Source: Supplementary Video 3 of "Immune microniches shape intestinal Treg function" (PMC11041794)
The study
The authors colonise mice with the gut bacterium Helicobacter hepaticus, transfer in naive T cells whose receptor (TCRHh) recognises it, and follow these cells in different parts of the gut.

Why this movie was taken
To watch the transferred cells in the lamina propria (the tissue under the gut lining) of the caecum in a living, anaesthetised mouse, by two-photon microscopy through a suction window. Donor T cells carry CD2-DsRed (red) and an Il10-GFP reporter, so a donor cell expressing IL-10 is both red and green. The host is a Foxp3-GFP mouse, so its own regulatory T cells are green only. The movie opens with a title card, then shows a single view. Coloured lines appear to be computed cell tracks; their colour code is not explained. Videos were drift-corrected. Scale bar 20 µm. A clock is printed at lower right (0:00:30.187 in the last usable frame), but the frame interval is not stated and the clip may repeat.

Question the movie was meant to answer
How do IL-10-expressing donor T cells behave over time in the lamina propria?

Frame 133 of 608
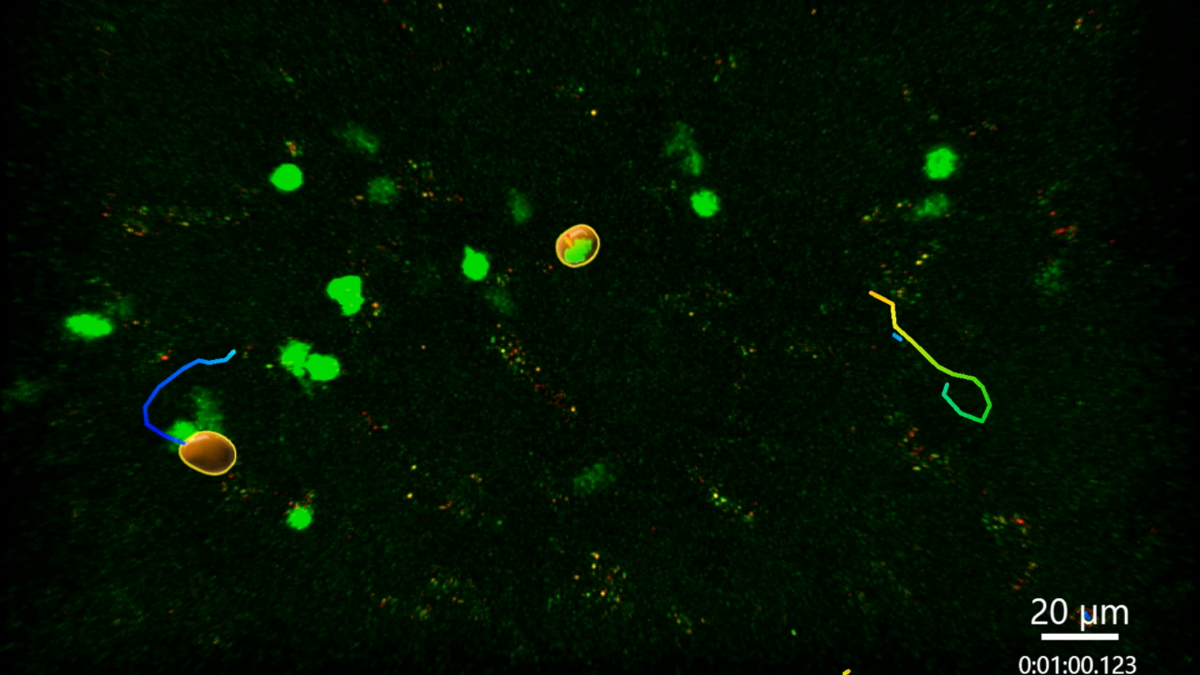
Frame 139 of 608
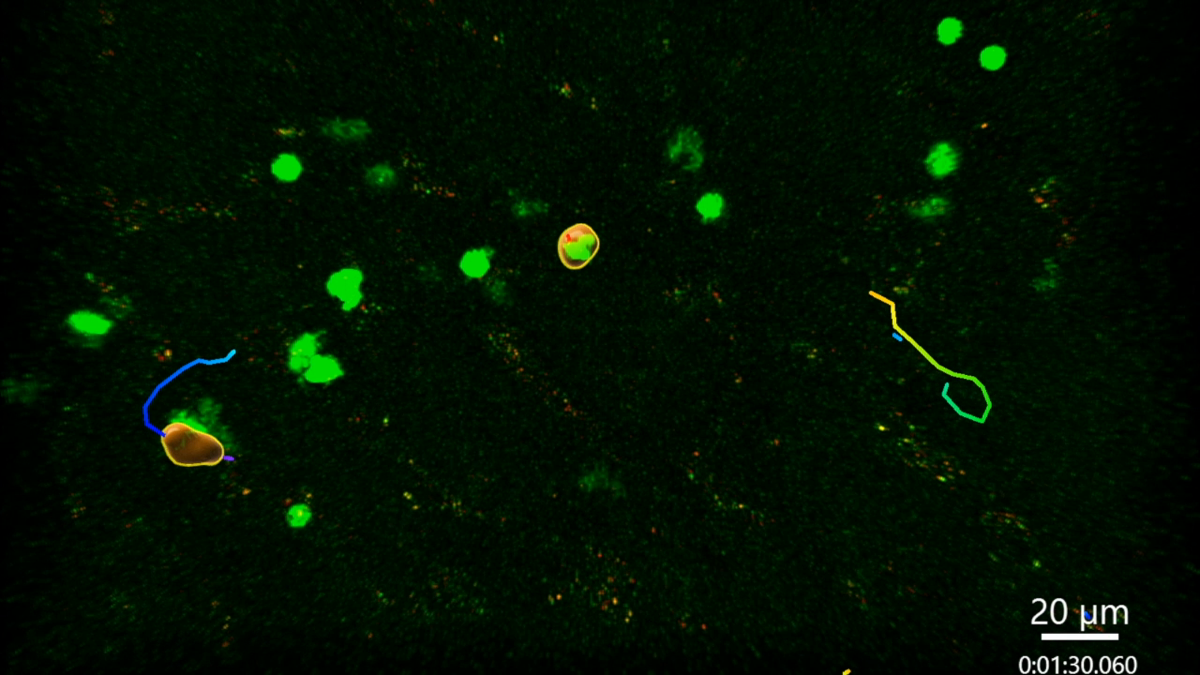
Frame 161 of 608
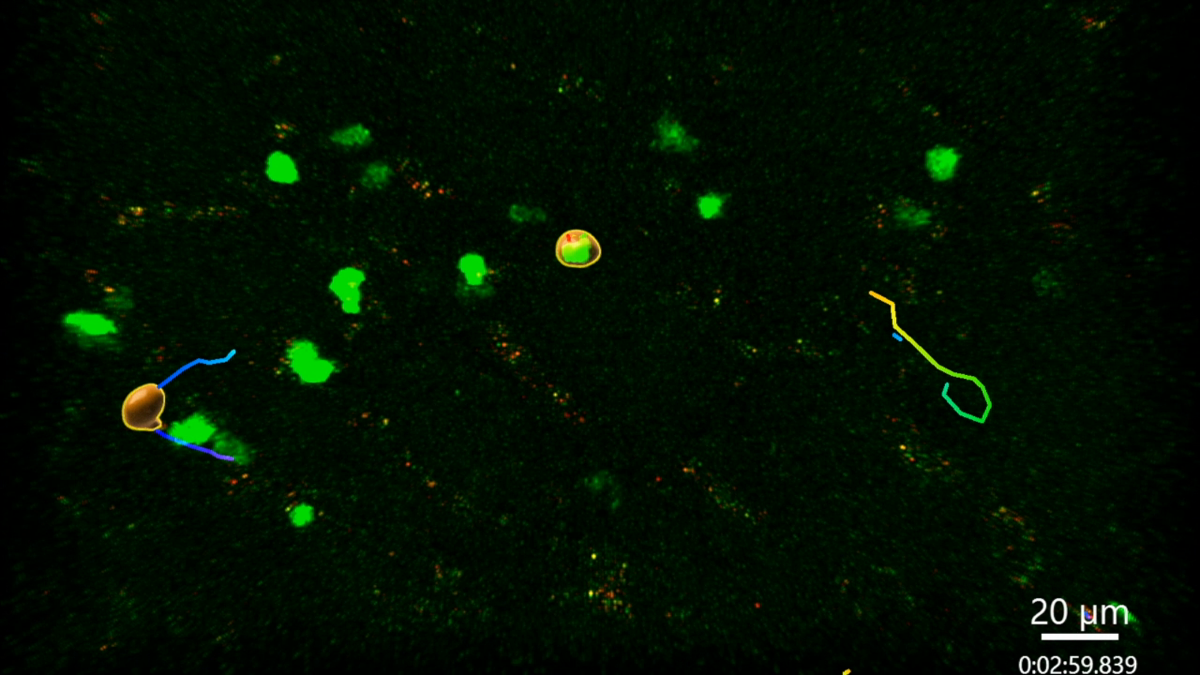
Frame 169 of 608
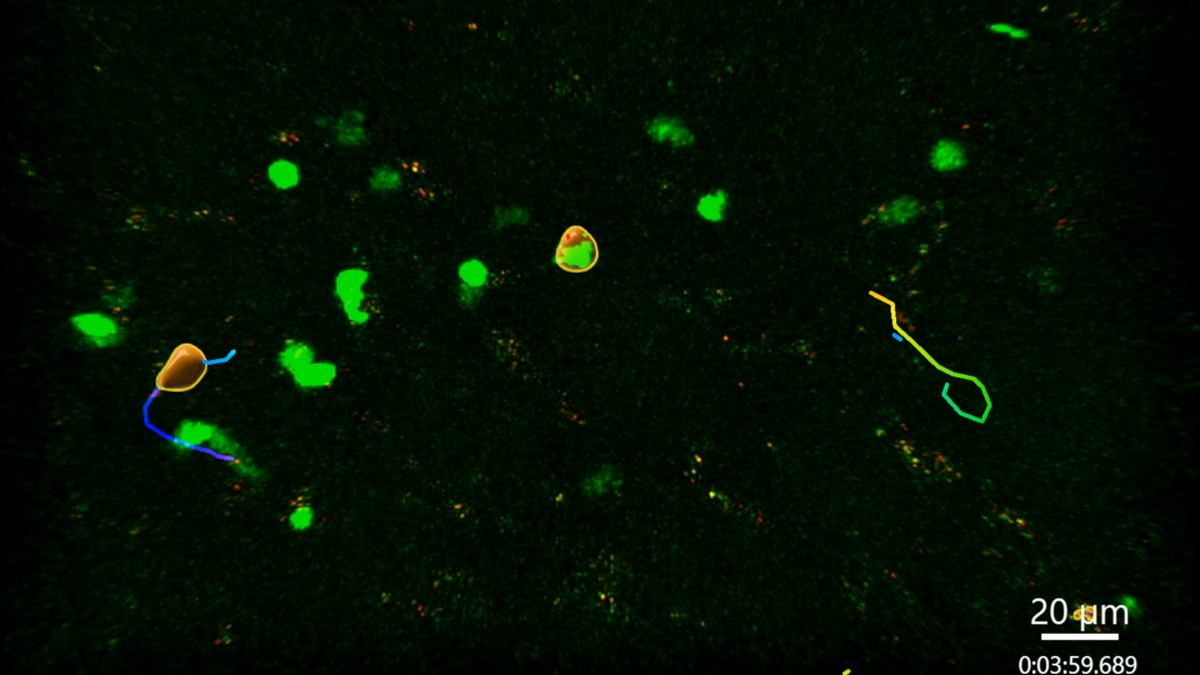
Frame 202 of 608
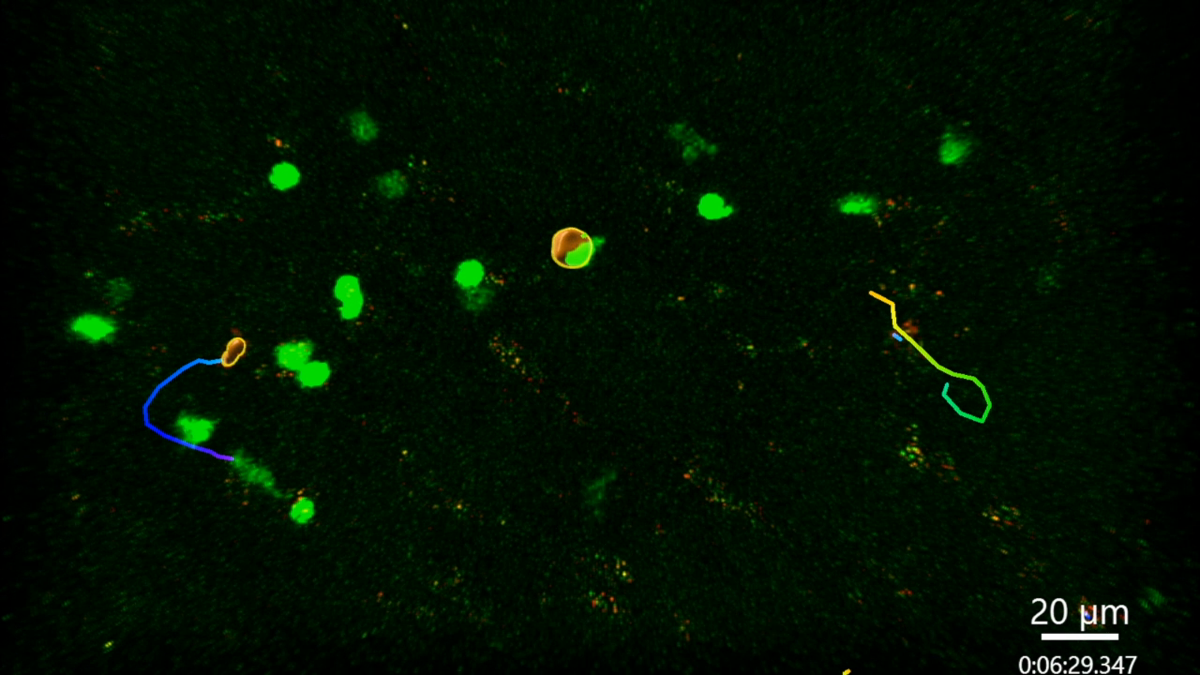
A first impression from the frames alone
The apparent double-positive donor separates into two bodies. Seen: at first, bright GFP sits inside the central donor's outline and would be read as an Il10-GFP donor. GFP and DsRed have different centres from the start, clearest in frame 374, which replays 0:30 without surfaces. GFP covers less and less of the donor (frames 202, 253, 277, 303) and is clear of it by 17:57. Established: two soluble reporters in one cytoplasm should move together. Inference: the GFP belongs to another cell, presumably a host regulatory T cell, so the movie may show no strongly Il10-expressing donor. A shared GFP channel plus a depth projection can therefore create false double positives.

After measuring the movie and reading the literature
A "double-coloured" T cell is two cells
In one movie of transferred gut T cells, the one cell that looks brightly red and green proves to be a red cell overlapping a separate green cell, which moves away after about 14 minutes.

What is not settled comes first. The movie is a projection without z planes, the green partner was not stained, and the lone donor's own IL-10 signal cannot be read from display colour. What follows concerns one pair in one movie.

Donor T cells are red and turn green if they express IL-10; the host's Tregs are also green. A yellow cell may thus be one IL-10 producer or two overlapping cells. Of 3 donors seen, 1 looks brightly double-coloured, and that 1 separates.

The recording is shown twice, the second time without rendered surfaces, giving 41 time points over 20 minutes. Red and green overlap for about 13 minutes, with centroids 1.4-5.9 µm apart. Overlap fluctuates and does not shrink steadily, contrary to the first reader. The green body then draws out, rounds up, and ends 18.1 µm away with an 8.0 µm gap. It is cell-sized and essentially free of red. After drift correction it moves 15.3 µm net and the donor 2.7 µm. Its summed brightness falls by about a third, possibly through depth.

Two soluble reporters in one cytoplasm should travel together (established). In Video 4, without host Foxp3-GFP, they do in 1 donor: 33 of 33 usable samples have centres within 0.155 cell diameter, median 0.027. At the end of Video 3 the offset is about two diameters.

The wider inference must be narrowed. After separation the donor's green/red ratio is 0.33-0.51, much like the other two donors. But the donor called IL-10-positive in Video 4 runs from 0.38 to 2.24, so a low ratio does not prove absence. That the movie has no strongly IL-10-expressing donor is likely (60%), not shown. That the partner is a host Treg is inferred from about 19 similar green cells.

Contact is also unproven. Chance puts a donor within 5-6 µm of a green centre in 3-4% of positions, about 9-12% for at least one of three, and the steps of red and green were not significantly coupled (p = 0.16).

The paper does not describe the separation. It cites the video for motile Il10+ cells, records surface "co-expression", and mentions overlapping cells only in general. Whether any such pair entered Fig. 1j is unknown. The conclusion that donors make IL-10 does not rest on this movie: flow cytometry shows it, and Fig. 5 used B6 hosts.

The nearest opened paper, PMC9462475, imaged Treg-effector contact and met unmixing conflicts. What is left as new is one worked example of a known error. Raw stacks, or different colours for Foxp3 and Il10, would settle the rest.

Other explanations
1. One donor with both reporters in different compartments: about 1%. Against: a cell-sized body reaches an 8.0 µm gap while DsRed stays.

2. Donor fragment, or unequal division: about 2%. For: the streak at 14-17 min could look like a bridge. Against: the body becomes compact, is as large as the donor footprint, and lacks red.

3. GFP body is an Il10-GFP donor that lost DsRed: about 5%. Not tested; host green cells greatly outnumber donors.

4. Other green cell, such as a myeloid cell: about 4%. Not tested; autofluorescence was subtracted.

5. Drift, bleaching or display: under 1% for the separation. The roughly one-third brightness drop does not move a body.

Contact or chance overlap in depth: a random point lies within 5-6 µm of one of about 19 green centres with probability 0.030-0.043, so about 9-12% for at least one of 3 donors. Red and green steps during overlap were not significantly coupled (x correlation -0.03, y 0.51, permutation p = 0.16). Chance overlap is therefore not excluded.

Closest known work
PMC11041794 (opened): the source. Same movie; does not report the separation.

PMC9462475 (opened, passages): nearest opened paper. Intravital imaging of Tregs and effector T cells in islet grafts: under 20% of effectors contacted Tregs, about 4% of time, and Tregs were imaged as non-visible or EGFP in separate data sets because of unmixing incompatibilities. Same: Treg-effector proximity and colour conflicts are known. Differs: no reporter sharing the Treg colour, another organ.

PMC4268825 (opened, passages): DsRed effector T cells imaged with Treg depletion in the CNS; no false double positive in what I read.

PMC6592685 (abstract only): flow-cytometry doublets formerly ignored as artefacts.

PMC3990987 (abstract only): effectors contact tumour Tregs.

Left as new: only this one worked example, in a published movie, of a bright double positive that separates with time.

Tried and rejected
- First showing for measurement: rejected, surfaces hide the red signal.
- Raw green: counted the donor's own orange as GFP; a check subtracts 0.42 x red. Separation holds in both.
- "Coverage falls steadily": rejected (0.09-0.95).
- G/R as proof that the lone donor lacks Il10-GFP: withdrawn (Video 4 donor 0.38-2.24).
- Step coupling as evidence for contact: p = 0.16, not significant. The comparison with single reference cells gave undefined values because the reference is their own median, so it was not used.
- Chance overlap: 0.030-0.043 per donor, not excluded.
- Left donor: begins near a dim green cell and moves off, but never reads as one cell; not counted.
- Matching Fig. 1i LP to this field: not established.

